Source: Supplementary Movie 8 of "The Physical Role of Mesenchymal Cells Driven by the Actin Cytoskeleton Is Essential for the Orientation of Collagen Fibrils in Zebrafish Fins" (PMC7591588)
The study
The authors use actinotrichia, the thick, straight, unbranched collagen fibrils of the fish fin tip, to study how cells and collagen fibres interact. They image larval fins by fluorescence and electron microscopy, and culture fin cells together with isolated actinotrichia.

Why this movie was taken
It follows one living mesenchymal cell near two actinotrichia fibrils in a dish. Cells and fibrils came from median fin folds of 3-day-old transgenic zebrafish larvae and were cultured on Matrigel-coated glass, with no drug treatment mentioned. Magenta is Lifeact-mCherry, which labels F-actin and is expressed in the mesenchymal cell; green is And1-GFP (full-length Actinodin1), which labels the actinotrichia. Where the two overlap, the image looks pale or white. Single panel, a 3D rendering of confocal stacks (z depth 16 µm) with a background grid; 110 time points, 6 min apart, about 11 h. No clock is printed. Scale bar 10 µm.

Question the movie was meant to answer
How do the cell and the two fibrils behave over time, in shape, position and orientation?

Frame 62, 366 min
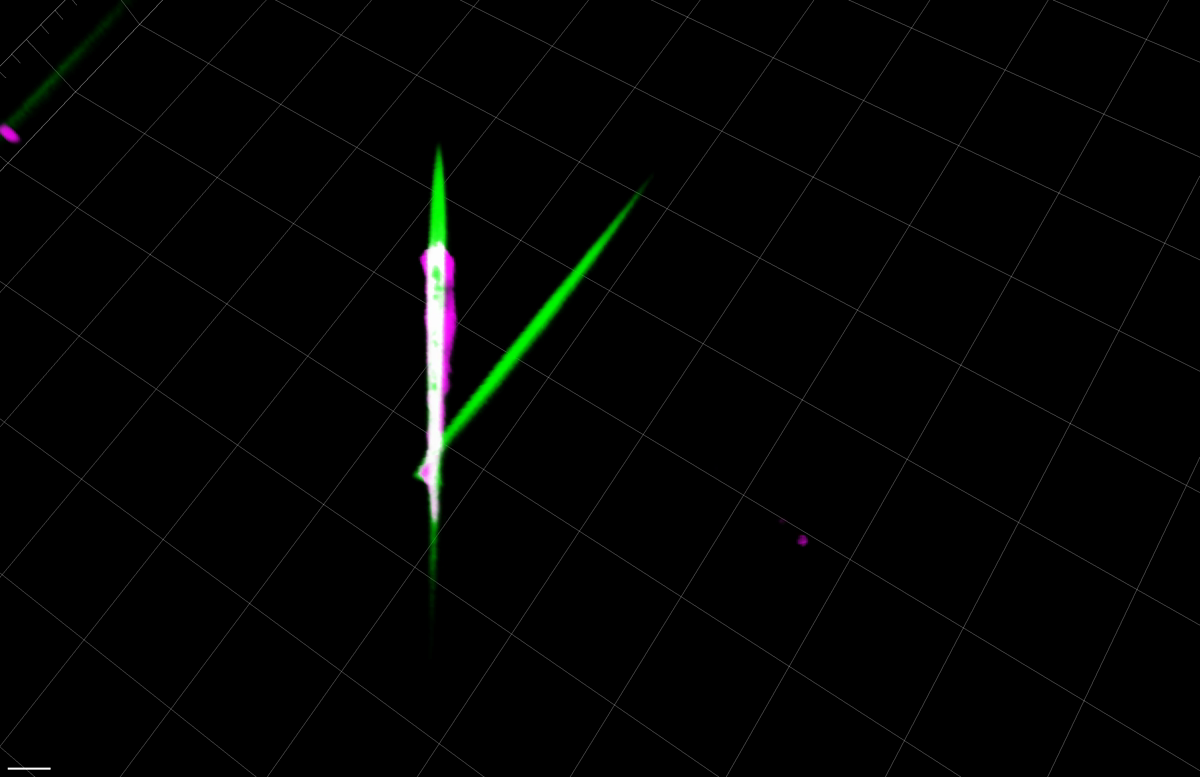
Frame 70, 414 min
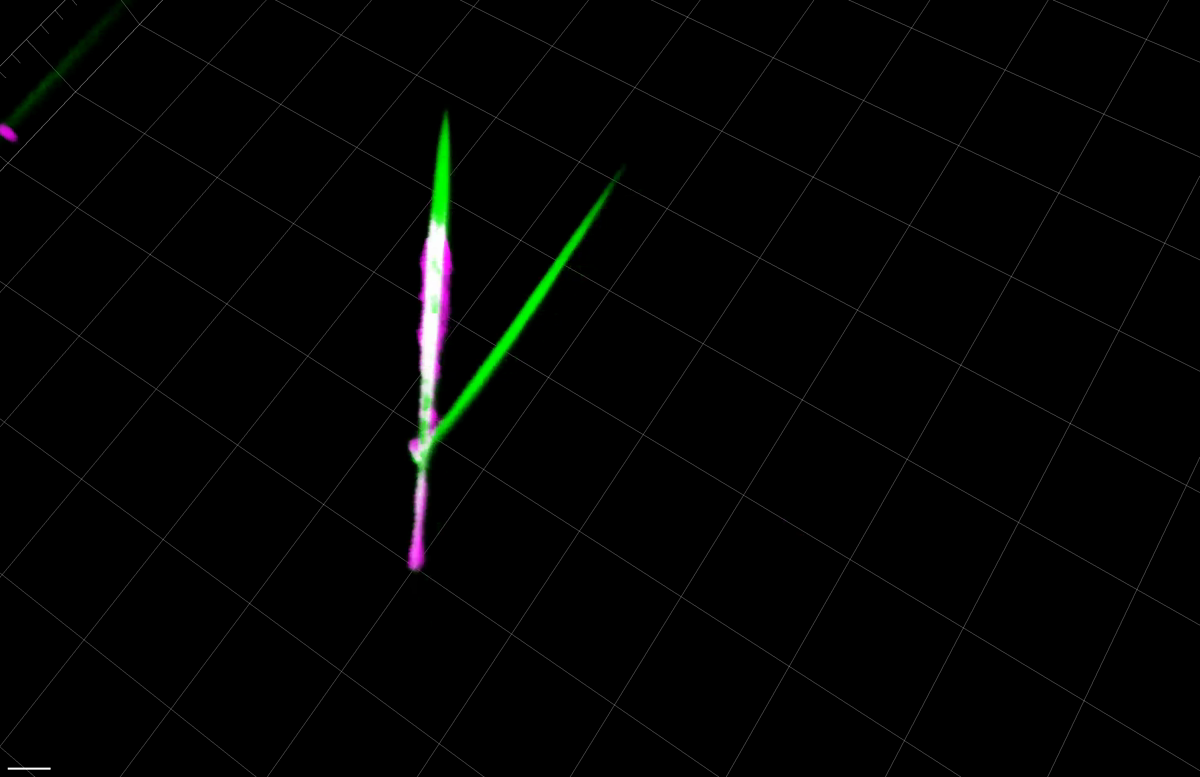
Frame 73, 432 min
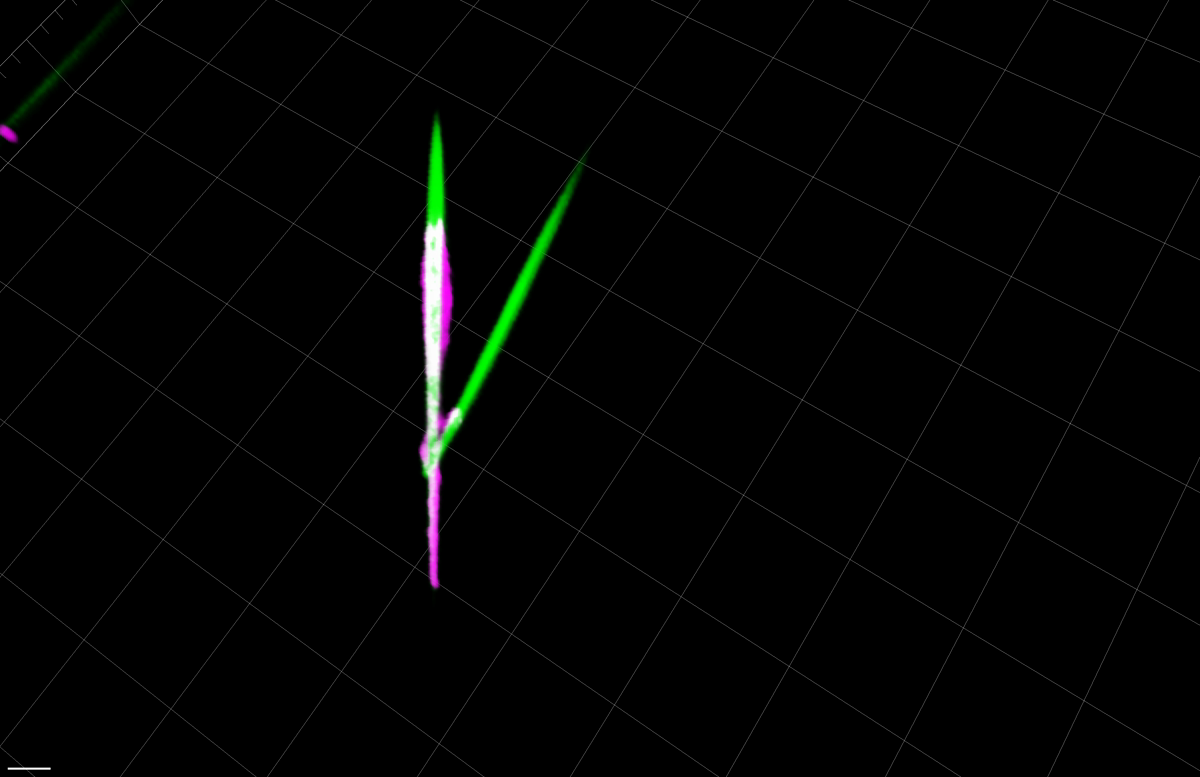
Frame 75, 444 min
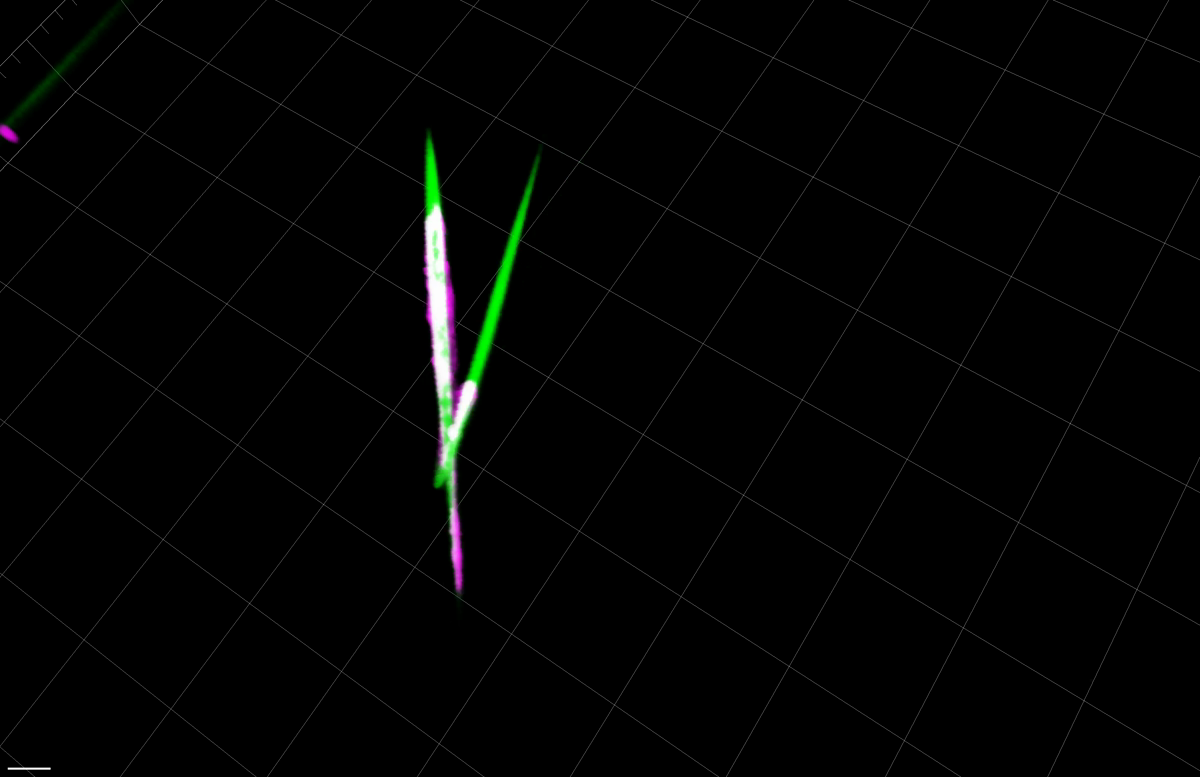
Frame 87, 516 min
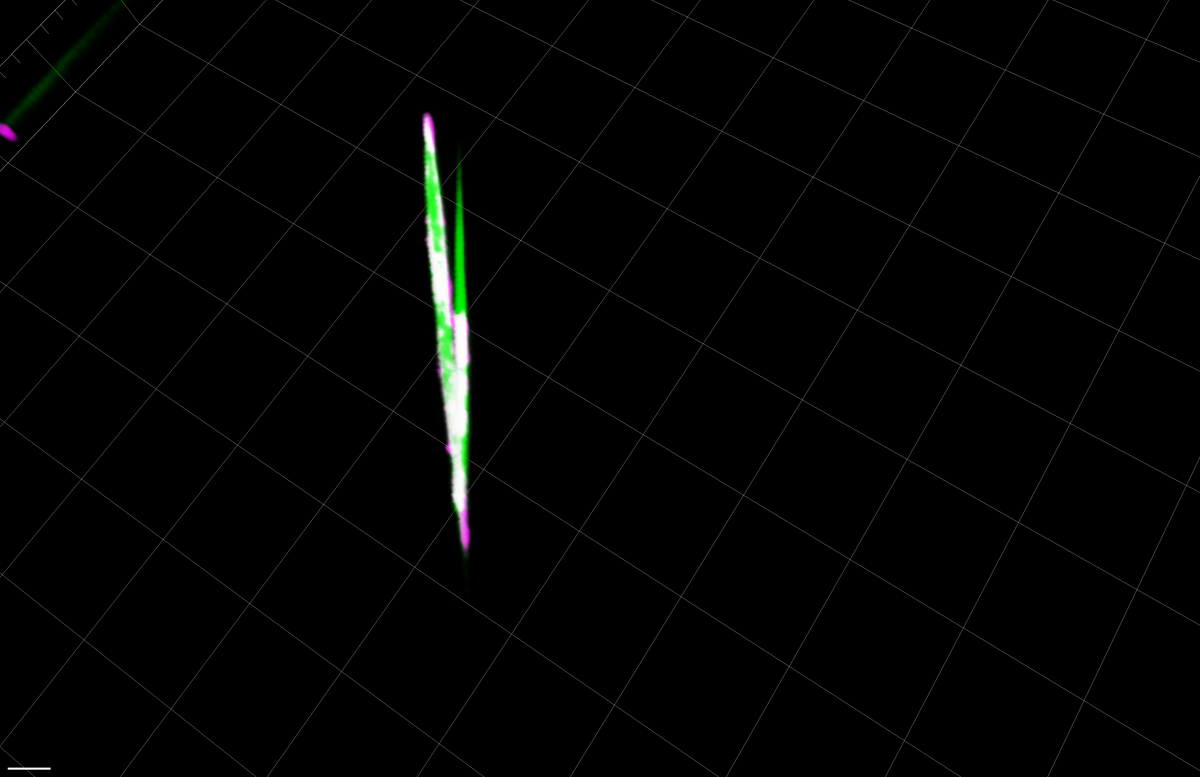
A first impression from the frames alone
Zipper-like closure: the cell coats the second fibril's long arm and the fibrils become parallel while the cell lengthens. Seen: a small Lifeact contact on the long arm becomes a continuous sleeve with a sharp tip. The angle falls from about 31° to nearly zero, in steps and pauses. The sleeve also advances during the 480–504 min pause, before the last closing step. The cell gets longer overall, so whole-cell shortening cannot be the motor. The distant fibril stays still. Inference: adhesion spreads along both rods and local actomyosin tension, or adhesive wetting/capillary-like zipping of one cell coating two rods, aligns them. Wetting would need little myosin and would differ from ordinary traction. First contact and turning appear together, so the order of cause at onset is open.

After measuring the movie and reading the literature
Fin cell swings two collagen rods parallel
One fish fin cell holding a stiff collagen rod spreads a sleeve onto a second rod while the two swing parallel, as the paper already reports; in a second movie a rod swings while its sleeve edge hardly moves, so turning need not be driven by an advancing, zipper-like sleeve, but the force behind it was not tested.

What causes the rods to turn is untested in these files: no force, no myosin readout, no cut and no filmed cell-free crossed pair. What follows concerns one cell with two rods in Video_8 and one rod pair in Video_9.

Actinotrichia are stiff collagen rods that lie side by side in the fish fin. In Video_8 a mesenchymal cell wrapped round one rod brings a crossing rod parallel to it. The first reader described a zipper: the cell coats the second rod's long arm and the fork closes.

The description is mostly right. After correction for the tilted view, the fork closes from 28.8° at frame 72 to 3.5° at frame 88, in steps, while a Lifeact sleeve spreads along the arm and the cell lengthens by 29%. A distant reference stays within about 2 px. Whole-cell shortening is not the motor in this phase.

The order of events is less clear than either the reader or my first draft said. A web touches the arm at frame 66 and withdraws without closure. The angle then drops about 5° in frames 68-71, well outside its earlier scatter, before a sleeve is measurable, although actin is already in the crotch of the fork. A contact spot is present at frame 72. The largest closure, frames 72-76, runs together with the fastest sleeve spread, which a zipper would predict. Increment correlations hint that closure comes first, but not after allowing for the lags searched (p 0.21-0.27). Earlier, the fork fell by 17° in one 6-min step with actin on the short arm only; moving debris then makes flow a possible helper.

The stronger evidence is Video_9. In its one rod-pair closure the projected angle falls 17-20° by two fits, while the sleeve edge moves 1 px in 12 min and 11 px in 18 min. That rod was already held when filming began. Sleeve advance is thus not always needed for turning.

The paper reports the event itself in text and Fig. 4, with an arrowhead on this branch, shows envelopment (Fig. 3) and finds that bundles do not accumulate without live cells or with cytochalasin D, Rho inhibitor or blebbistatin. Those drugs also stop elongation, so they do not tell pulling from spreading. Similar catching and pulling is known in fibroblasts on nanofibres and platelets on fibrin.

I favour active gathering by local actomyosin holds at about 60%. What is left as new is timing detail from two closures, so interest is low.

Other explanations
1. Adhesive wetting or capillary zipping as the main cause: about 15%. For: sleeve and closure run together in frames 72-76, elongation, SEM of membrane enveloping rods (Fig. 3F-G'). Against: Video_9 closure with nearly still sleeve, myosin and Rho drug block in bulk culture.
2. Mixed, with adhesion setting the final angle and myosin turning the rod: about 15%; not separable here.
3. Flow or drift: about 20% as a contributor to the single 252-258 min step (debris and distant rod move then: movie sheets); under 5% for frames 72-91.
4. Self-aggregation of rods: under 5%; NaN3 cell-free cultures gain no bundles (Fig. 5H), a bulk count, not filmed crossed pairs.
5. View or display artefact: rendering is saturated and tilted, but the Video_8 closure survives grid correction. Wobbles of 1-2° are noise.

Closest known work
Nearest: PMC7591588 (source, opened): same cell, same closure, actomyosin proposed. Left as new: only the timing, that in the one Video_9 closure the sleeve edge hardly moves, and that Video_8 has closing episodes without a measurable long-arm sleeve.
PMC7374753 (opened, passages): fibroblast twines catch a neighbouring nanofibre, broaden into sheets and pull it inward while the cell spreads over several fibres. Differs: anchored elastic fibres, not free rigid rods rotating.
PMC5668372 (opened, passages): platelet filopodia pull fibrin transversely and bundle it by actomyosin. Differs: fibres kink and cells compact.
PMC5478281 (opened, passages): axon shafts zipper by adhesion against tension. Differs: flexible axons stick to each other, no cell coats them.
PMC11409509 (opened, passages): actinotrichia movement in fins; no single-cell closure in passages read.
PMC10497540 (abstract only): protrusions coil round fibres.

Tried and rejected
- Sleeve leading closure: not shown. Closure leading sleeve: suggested at lag -1, lost after correction for lags.
- My claim that closure to 28.8° at frame 72 precedes the sleeve: withdrawn.
- Perspective as the cause of the Video_8 angle change: rejected.
- Drift in frames 72-91: rejected.
- First measuring script failed, replaced.
- A second Video_9 fork (upper thin rods) opens and closes between frames 14 and 26 (green span 13.5, 31, 6.5 px); only a width, no sleeve measured, so not counted.
- Searches for cells zipping or wetting two rods found no match; titles and abstracts only.

